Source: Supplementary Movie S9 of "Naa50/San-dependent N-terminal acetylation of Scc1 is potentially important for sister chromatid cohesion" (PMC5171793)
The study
The authors use genetics, biochemistry and live imaging in Drosophila to ask what Naa50/San does during development and cell division. In cultured S2 cells they deplete proteins with double-stranded RNA and film mitosis.

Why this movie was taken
It belongs to a set filmed 72 h after RNAi (control, san, deco, and san plus deco; Deco is another acetyltransferase). The supplement lists this one as san RNAi alone; the main text cites the movies of this set in a slightly different way, so the treatment is not fully certain. The cells stably express GFP-Histone H2B (chromosomes, green in the merge) and mCherry-α-tubulin (microtubules, red in the merge). Three panels, unlabelled: by appearance, left is tubulin in grey, middle is H2B in grey, right is the merge. Live S2 cells on Concanavalin A, 100x objective; maximum projections of 5 planes 0.8 µm apart, one frame every 30 s. The printed clock (h:min:s) runs from 00:00:00 to 01:39:00. No scale bar is visible in the frames supplied.

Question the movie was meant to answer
How do the chromosomes and microtubules behave over time in a dividing cell after this treatment?

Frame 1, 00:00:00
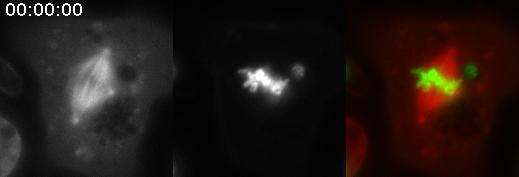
This S2 cell is in mitosis, flattened on Concanavalin A, with mCherry-α-tubulin marking its microtubules and GFP-H2B its chromosomes. Normally, cohesin holds sister chromatids together while their kinetochores capture microtubules from opposite poles. The opposing pull lines the chromosomes up at the equator. Unattached kinetochores keep the spindle checkpoint active, and once all are attached, separase cuts cohesin and the sisters part. In earlier Drosophila and human cell work, loss of San/Naa50 weakened cohesion, so this film, probably san RNAi, asks whether sisters stay paired long enough to align and segregate.

The cell has already built a spindle, with dense microtubule bundles converging on two main poles. A third tubulin focus lies at the spindle's flank near the chromosomes. It may be an extra, unclustered pole, which is fairly common in S2 cells even without treatment. The condensed chromosomes are gathered across the mid-spindle, but as a ragged band with protruding arms, so this is prometaphase or an imperfect metaphase. One frame cannot tell whether sisters are still joined. A dimmer, round H2B body sits beside the spindle in a tubulin-poor pocket, more like a micronucleus or engulfed chromatin than a chromosome the spindle has failed to capture.

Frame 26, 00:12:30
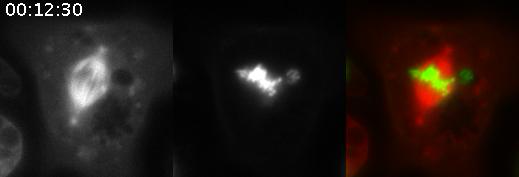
The cell spends these 12.5 minutes tightening its metaphase arrangement without entering anaphase. The H2B-marked chromosomes draw in from a ragged band to a narrower, still uneven plate, mostly in the first four minutes, as would be expected if kinetochore fibres from the two main poles are balancing their pull. No sister groups move apart, so nothing here shows cohesion failing, although sister pairs are not resolved. One arm or chromosome still juts beyond the spindle's edge, and an incomplete attachment there could be keeping the checkpoint on.

The microtubules gather into a denser, more barrel-shaped body. The two pole foci stay about equally far apart, but the dense bundles now end short of them, leaving thin links. Probably the kinetochore fibres are converging slightly inside the centrosomes, a loosening often seen in S2 cells. The third focus persists as a sharp corner on the spindle's flank and stands out from its surroundings as strongly as at the start. It sits close to the jutting arm, so an unclustered third pole may still be capturing chromosomes at that end of the plate. The dim H2B body stays outside, which fits chromatin with no spindle attachment.

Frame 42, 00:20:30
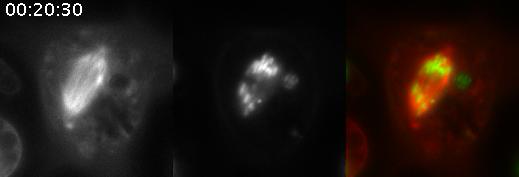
The cell loses its metaphase arrangement, and its chromatids are now drawn toward opposite poles. H2B shows the uneven plate holding until about 15 minutes, loosening by 16:30, opening into a tangle of separate bodies at 18:00 and resolving into two groups between 19:30 and 20:30. Sister cohesion has therefore been lost, for most chromosomes at least.

The cause is less certain. If the checkpoint was satisfied, separase would cut cohesin and all sisters should part together. The control cell of this 72-hour set also opens its plate through a brief tangle, in about 1.5 to 2 minutes, so a tangle alone is not abnormal; this cell takes roughly 3 minutes. In addition, chromatids nearer the lower pole stay strung along the spindle while the other group is more compact. That still leaves room for weakened cohesin giving way under tension before true anaphase, as expected for San loss. Chromatids shuttling back would favour this; steady poleward travel and cytokinesis would favour anaphase.

Microtubules now run as long parallel bundles between the groups in a longer, narrower spindle, which both explanations allow. The third focus has not gone: from about 20:00 it becomes the brightest point of the spindle's flank, so microtubules are gathering there while chromatids separate. An extra pole could have left some kinetochores attached in two directions, which would slow or string out their separation without any cohesion defect. The dim H2B body again stays put.

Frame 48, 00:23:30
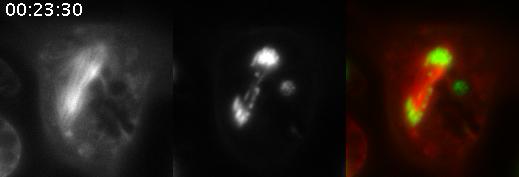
The cell carries the two chromatid groups steadily toward opposite poles, leaving several pieces of chromatin trailing between them. The gap widens in every frame without shuttling back, while each H2B mass compacts near its pole. This shifts the balance toward anaphase, although early cohesion loss could still explain the preceding frayed plate. In the san and the san plus deco films of this study, chromatids instead wander along the spindle for an hour or more.

Segregation is not clean. From about 22:00 small H2B bodies become distinct in the midzone, and by 23:00 a thin thread links them to the upper mass. These could be lagging chromatids held by attachments to both poles, stretched arms, or a bridge of DNA still joined by catenation, residual cohesion or a fusion. The thread and the nearest pieces lie along the same flank bundle that carries the third tubulin focus. In cancer cells, an extra pole that later merges into a bipolar spindle is a major source of faulty kinetochore attachment (PMC2719800), so the third focus is a plausible cause here that needs no San defect. Lagging would also fit damaged cohesion, but a true bridge would mean some DNA stayed linked.

The spindle lengthens modestly and its microtubules gather into a narrower bundle between the masses, probably as kinetochore fibres shorten and antiparallel microtubules form the central spindle. No cleavage furrow is evident yet.

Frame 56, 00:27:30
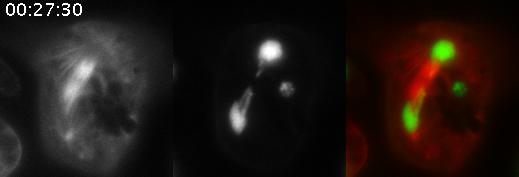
The cell continues out of mitosis: the two chromatid groups move farther apart without shuttling back while their chromosomes merge into smoother masses. The upper becomes a nearly round ball and the lower a tapered mass, as expected when chromatids cluster before nuclei re-form. This further favours true anaphase, now nearing telophase, over chromatids scattered during a checkpoint arrest.

The trailing chromatin is partly sorted. A small body beside the upper mass joins it, and the linking thread thins until a gap opens at about 27:00. The link may have been resolved or broken, or stretched below detection. The midzone pieces now look less like free lagging chromatids than like long arms drawn out behind the lower mass.

Microtubules clear from near the poles, leaving a shorter, denser bundle between the masses, probably kinetochore fibres disassembling as the central spindle consolidates. Fine astral microtubules fan out near the upper mass. A furrow is still not evident.

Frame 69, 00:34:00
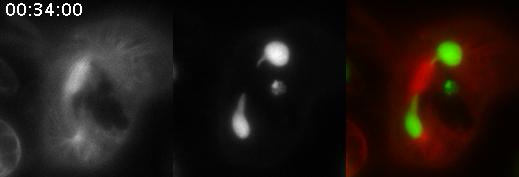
The cell enters telophase, and the two chromatid sets become fully separate by H2B signal. The masses move only about a tenth farther apart, but the gap between their tails widens severalfold as trailing chromatin is drawn in. By about 29:30 the lower mass's paired arms merge into one tapered tail, while the upper keeps a thin stalk. No H2B pieces remain between them, so any residual link was resolved, broken or is too faint to detect. The upper mass also swells slightly, possibly early decondensation.

Microtubules reorganise as expected when Cdk1 activity falls. The midzone bundle shortens and compacts, probably into an antiparallel central spindle, while asters spread from both pole regions, strikingly at the lower one by 32:00. The cell's upper part shifts sideways and the bundle now lies close to one cortex, perhaps preparing one-sided ingression, but no clear furrow is resolved. The dim H2B body remains unincorporated; its chromatin is increasingly concentrated on one side.

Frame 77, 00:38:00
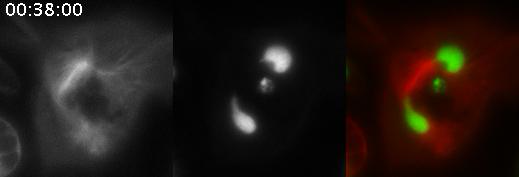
The cell stays in telophase, having stopped separating its chromatid sets and begun reshaping the future nuclei. The H2B masses draw slightly closer together, so spindle-driven poleward movement is over. The upper mass shortens its stalk and swells a little, then within about a minute, from 37:30, becomes notched. Its chromatin may be decondensing unevenly inside a new envelope, or yielding to a neighbouring structure: a microtubule bundle that sharpens from about 36:30 runs close to the notch, and the tubulin-poor pocket lies beyond it. No envelope marker decides this. The lower mass turns and keeps its bent tail, so its trailing chromatin is still not fully gathered in.

The central spindle thins into a narrow, slightly longer line and tilts, perhaps as antiparallel microtubules are crosslinked more tightly or pushed together by ingression. A furrow is still not resolved. The lower aster loses its sharp focus, through microtubule loss or centrosome movement out of focus. The dim H2B body remains separate.

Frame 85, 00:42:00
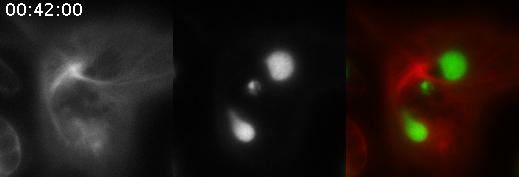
The cell goes on rebuilding interphase nuclei, the upper one well ahead of the lower. By about 39:30 the upper H2B mass has opened its notch out into a flattened side, then enlarges and rounds up elsewhere, with slightly dimmer, more even signal, as expected if chromatin is decondensing inside a resealed envelope. The flat side faces the same way as the notch did and is still there at 42:00, bordered by a tubulin-poor pocket that reaches toward the central spindle. Something lasting therefore probably limits the nucleus on that side, such as a vacuole or a chromatin-free part of the nucleus. Tubulin is now more clearly excluded around the H2B, which supports a sealed envelope without proving it. The lower mass rounds its body but keeps a fainter, broader tail, so its late-gathered chromatin still distorts the nucleus.

The central spindle loses its straight bar shape. From about 40:30 its microtubules converge on a bright focus near the upper nucleus, with one bundle sweeping past that nucleus and another curving along the cortex toward the lower one. This could be a one-sided furrow pinching the microtubules toward a midbody, or interphase reorganisation; no furrow membrane is resolved. The dim H2B body drifts toward this focus but joins neither nucleus.

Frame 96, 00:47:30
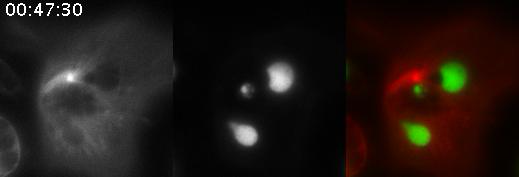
The cell settles further into interphase, with both nuclei now apparently rebuilding. Tubulin becomes excluded around the lower H2B mass, so a sealed envelope is probably re-forming there too, while its tail shortens and the nucleus turns late in the interval. The upper nucleus keeps its flattened side facing the tubulin focus; from about 44:30 that side deepens and by 46:30 it is clearly notched again. The tubulin-poor zone reaches beyond the notch and ends in a small knob, so the chromatin may be yielding to a vacuole pressed against it, or leaving a chromatin-free nuclear space such as a re-forming nucleolus, rather than being dented by microtubules.

The flanking microtubule bundles fade by about 45:00, leaving a compact focus with a short arc along the cortex. This fits a maturing midbody, though a centrosome remains possible. The nuclei stay equally far apart until about 45:00 and then begin to approach, ending about a tenth closer. No furrow is resolved, so completed cytokinesis is unproven. The dim H2B body still joins neither nucleus.

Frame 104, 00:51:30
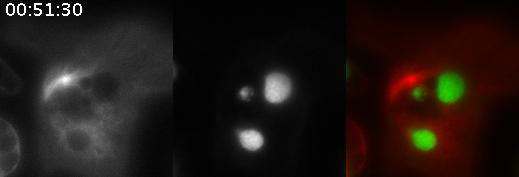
The cell finishes gathering its chromatin into two rounded interphase nuclei. The lower nucleus draws in its tail mainly after 49:00, leaving only a faint point by 51:30, and a clear round zone without tubulin now surrounds its H2B. The trailing chromatin has therefore apparently been incorporated into this nucleus rather than left as a new micronucleus.

The upper nucleus fills its notch by about 49:30, keeping a flattened side. Beside that side, a small round tubulin-poor compartment becomes distinct, with tubulin between it and the nucleus. This weakens my nucleolus suggestion; a vacuole pressing on the nucleus is more likely.

The tubulin focus persists, while its cortical arc thickens and finer microtubules fan out past the upper nucleus. A regrowing interphase array fits this better than a steadily shrinking midbody, but neither is proven. The nuclei come about 15% closer with no visible boundary between them, so failed or regressed cytokinesis is a real possibility. The dim H2B body stays separate, as before.

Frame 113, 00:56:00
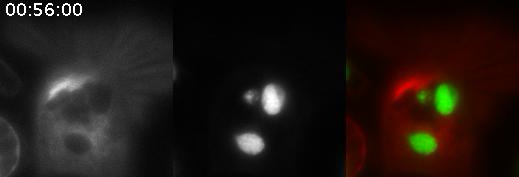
The upper nucleus loses its even, rounded appearance. From about 53:00 its H2B gathers into a bright, elongated body on the side facing the dim H2B body, leaving a fainter crescent on the far side. Tubulin is excluded from both regions, so they probably share one nucleus. The nucleus may be turning so that a flattened or cupped part is seen edge-on, or its chromatin may be redistributing around a chromatin-poor region; one projection cannot separate these. It is too early and too one-sided to call mitotic condensation. Its flattened edge becomes convex as the neighbouring tubulin-poor compartment grows indistinct.

The lower nucleus enlarges slightly into an oval with a blunt point, consistent with continued expansion. The upper nucleus moves toward it, closing their spacing by roughly another 15% with no visible boundary between them, so a binucleate outcome remains plausible. The tubulin focus spreads into a broad cortical band, which further weakens the midbody reading and favours an interphase array. The dim H2B body, now clumpier and nearer the upper nucleus, remains separate.

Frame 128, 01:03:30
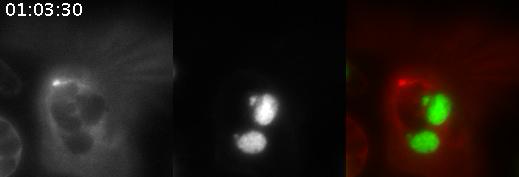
The cell draws its two nuclei together in a shared, crowded region: the upper one moves until they nearly touch, with their centres about 27% closer and still no visible boundary between them. The approach itself is not evidence of San loss or of failed cytokinesis. In both control films examined and in the deco film, the two nuclei also come back together after division, and one of those controls had first formed a waist between them. One binucleate cell and two daughters pressed together therefore both remain possible; only the missing boundary leans toward the first. Several rounded tubulin-poor compartments, probably vacuoles, become clearer beside the nuclei and may crowd or push them.

The lower nucleus first rounds off its blunt point by 01:00:00, then from 01:01:00 a small, faint H2B body sits at that same side. It may be a bleb or micronucleus left from the trailing chromatin, which would correct my view that the tail was fully incorporated; debris coming into focus is also possible. The upper nucleus keeps its bright region and fainter crescent, while the clumpy dim body now lies almost against it, without clear fusion.

The cortical tubulin band shrinks to a compact focus with a short arc, and a thin line extends along the cortex toward the lower nucleus. This weakens the expanding-array reading and reopens a centrosome or midbody remnant.

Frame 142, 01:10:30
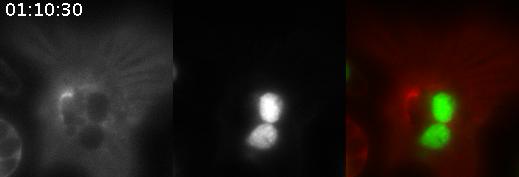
The cell brings its two nuclei into apparent contact: their centres draw about 15% closer and the H2B gap between them all but closes by 01:10:30. They keep distinct outlines and H2B brightness, so nothing shows them fusing. With no cell boundary visible between them, a shared cytoplasm remains the likelier reading, though touching daughters are not excluded.

The dim H2B body presses against the upper nucleus, blurs by 01:07:00 and is lost by 01:08:00. It may have merged, but blurring without obvious nuclear growth fits movement behind the nucleus or out of focus better. The small body by the lower nucleus shifts along its edge, looks detached at 01:06:00, then fades to haze. This favours a separate fragment over a bleb. The lower nucleus becomes more pointed, perhaps through crowding.

The tubulin focus moves inward and its arc shortens into a hook around a probable vacuole, while radial fibres sharpen across the spread cytoplasm. Interphase flattening could explain this, as could a focal shift.

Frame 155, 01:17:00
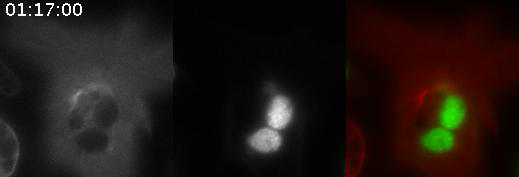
The cell holds its two nuclei in contact, neither fusing nor separating, while the upper one evens out its chromatin. Their centres stay equally far apart, but the upper nucleus slides sideways around the lower. Its bright region and fainter crescent blend by about 01:14:00 into one granular oval whose H2B brightness approaches its partner's. Continued decondensation would explain this, as would a cupped nucleus turning face-on. The similar texture fits two interphase nuclei, probably in one cytoplasm, since no boundary appears between them.

From 01:14:00 a faint H2B haze emerges at the upper nucleus's far edge and stands slightly apart by 01:17:00. It is probably the dim body returning from behind the nucleus, which argues against a merger. The haze by the lower nucleus fades.

The tubulin focus weakens into a thin arc capping the nuclei and probable vacuoles, favouring perinuclear microtubules over a stable midbody. The radial fibres disappear mainly after 01:16:00 as one cell edge draws inward, suggesting partial retraction, although a focal shift may contribute.

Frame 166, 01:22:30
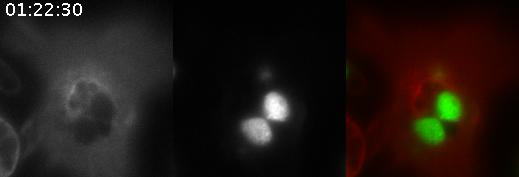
The two nuclei turn against each other in what is probably one cytoplasm, staying in contact with their centres equally far apart. The upper nucleus narrows by 01:19:00 and becomes bean-shaped by 01:20:00. Its hollow, facing the probable vacuoles, gives way by 01:21:30 to a flat face toward its partner's flank, while the lower nucleus tilts its long axis. A cupped nucleus rotating would explain the bean, so the previous smooth oval probably owed more to a face-on view than to continued decondensation.

As the flat face forms, a tubulin-poor compartment almost free of H2B opens in the wedge between that face and the partner, clear by 01:21:30 and nearly half a nucleus wide by 01:22:30. It is probably another vacuole, and it could be what flattens the nucleus, since its edge lies directly along the flat side. At the bean stage, tubulin is excluded from a fuller oval than bright H2B fills, and weaker H2B occupies the hollow. That fits a thin part of the cup, though a chromatin-poor region or overlapping vacuole is still possible.

The dim H2B body moves clear of the upper nucleus as a compact spot, evidence that it never merged. Microtubules redistribute from the cap into a clearer rim around the clustered vacuoles, and no boundary appears between the nuclei.

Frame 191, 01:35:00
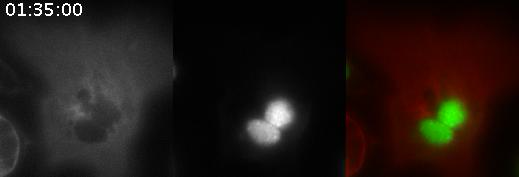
The two nuclei settle more tightly against each other without fusing. Their centres come about 15% closer, and a contact near one corner broadens into a face by about 01:33:00. The upper nucleus loses its flat end and becomes nearly round, while the lower turns its long flank toward it. Over the same minutes the tubulin-poor compartment in the wedge between them shrinks until almost none is seen, as expected if that probable vacuole had been holding the flat face and the gap open. Each nucleus keeps its own outline, texture and H2B brightness, so two separate envelopes probably remain. The strip of tubulin at their border fades as the contact broadens, so cytoplasm is probably squeezed out between them, although some of the approach could be overlap in projection, and the upper nucleus's softer edge suggests a change in focus. With still no cell boundary between them, one binucleate cell remains the likelier reading.

The dim H2B body blurs by 01:24:30 and is gone by 01:26:30. It was standing clear of the nucleus as it faded, so leaving focus is likelier than merging.

The microtubule rim around the vacuoles breaks up by about 01:24:30 into a bright patch, which moves against the nuclei by about 01:29:00 and later loosens into short strands around a re-emerging vacuole. A second, small tubulin focus lies on the far side of the nuclei from about 01:27:30 to 01:31:30, with a fine bundle skirting the lower nucleus; it could be a centrosome. This fits continual interphase remodelling rather than a stable midbody.

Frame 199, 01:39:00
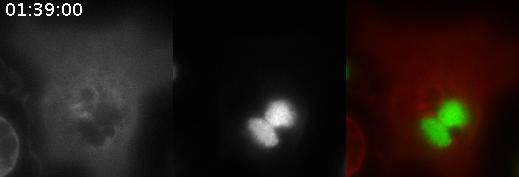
The two nuclei keep pivoting against each other without fusing or separating. The lower one swings its long axis steadily until about 01:37:30, so its free end turns away from its partner and opens a wedge beside their contact. Their centres stay equally far apart, and each keeps its own outline and H2B brightness. From about 01:36:30 a small tubulin-poor compartment, probably a vacuole, is again distinct in the wedge where one had shrunk away, and the upper nucleus flattens on that side by 01:38:30. This is the second time that flattening has accompanied a compartment in this place, which supports vacuoles crowding and indenting the nuclei, though nuclear rotation could contribute. Microtubules now outline the nearby vacuole as a ring, while their bright patch persists.

The film ends with two interphase nuclei of similar area and H2B signal, so no gross imbalance of chromatin is apparent, although a projection cannot count chromosomes. They probably share one cytoplasm, since no boundary appears, but failed cytokinesis was never seen directly. The dim H2B body has not returned. The cell therefore aligned its chromosomes imperfectly, then separated and incorporated most trailing chromatin. Premature cohesion loss, the expected San defect, remains possible but unproven from this cell.

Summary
In mitosis, microtubules pull on paired sister chromatids until the checkpoint is satisfied and separase cuts cohesin; the cytoplasm then divides. This cell begins with a bipolar spindle carrying a third tubulin focus on its flank, and a ragged chromosome band, which tightens into a narrower but uneven plate within about four minutes and holds until about 15:00. The plate loosens at 16:30, breaks into a tangle at 18:00 and resolves into two groups by 20:30. The groups then move steadily apart, trailing chromatin and a thin thread from about 22:00, along the flank that carries the third focus. The thread parts at about 27:00, and the sets are clearly separate by 34:00.

A central microtubule bundle forms between them, then reorganises from about 40:30 into a focus near one nucleus. The chromatin rounds into two interphase nuclei by 51:30, apparently taking in most of the trailing material. The nuclei stay about equally far apart until 45:00, then approach, touch by about 01:10:30 and remain in contact without fusing to 01:39:00, probably in one cytoplasm. Vacuoles appear to crowd and reshape them.

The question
The movie answers this partly. It shows the sequence clearly: imperfect alignment (00:00 to 15:00), a plate that opens over about three minutes (16:30 to 20:30), segregation to two poles with trailing chromatin (22:00 to 27:30), nuclear re-formation (38:00 to 51:30) and paired nuclei (01:10:30 to 01:39:00). Microtubules pass from bipolar spindle to central bundle to interphase array.

It does not show whether cohesion failed early. Sister pairs are unresolved, and steady poleward movement without shuttling favours true anaphase. Two control films of this study (S1 and S7) also open the plate through a tangle or brief loosening, but in about one to two minutes and without a comparable trail. The strongest cohesion phenotypes, in the 96-hour san film (S2) and the 72-hour san plus deco film (S10), look different: chromatids wander along the spindle for an hour or more. This cell is closer to control, with a slower, less clean anaphase. The later pairing of nuclei is shared by controls. One cell of uncertain treatment cannot attribute any defect to San loss.

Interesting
1. The trailing chromatin and thread lie along the spindle flank with the third tubulin focus, which stays sharp through metaphase and is the brightest point on that flank from about 20:00. An extra pole that leaves kinetochores attached in two directions is therefore a plausible cause that needs no cohesion defect; in cancer cells, merging of extra poles is a major source of such errors (PMC2719800). I am moderately confident of the association, less of the cause. Centrosome and CENP-A (CID) markers in many control and san-depleted cells would test it.

2. The daughter nuclei return to each other after about 45:00, and no furrow or boundary is resolved. The same return to contact occurs in controls S1 and S7 and in the deco film S8, so it is not a sign of San loss. In S7 the control also ends as two touching nuclei in what looks like one cell, so failed or regressed cytokinesis may be common in these flattened cells. A membrane marker with myosin or anillin would show whether a furrow forms.

3. The dim H2B body stays outside the spindle throughout division and joins neither nucleus visibly. It could be a micronucleus from an earlier faulty division, or engulfed chromatin. Its separateness during mitosis is clear; its identity is not. Lamin, CID and lysosome markers would distinguish these.

4. The two nuclei re-form unequally: one is rounded except for a flattened side by 42:00, while the other keeps a tail until about 51:30. Late-gathered chromatin probably delays envelope shaping, though this is one cell. By the end the nuclei have similar area and H2B signal, which argues against a gross imbalance. Envelope and nuclear-import reporters could time sealing.

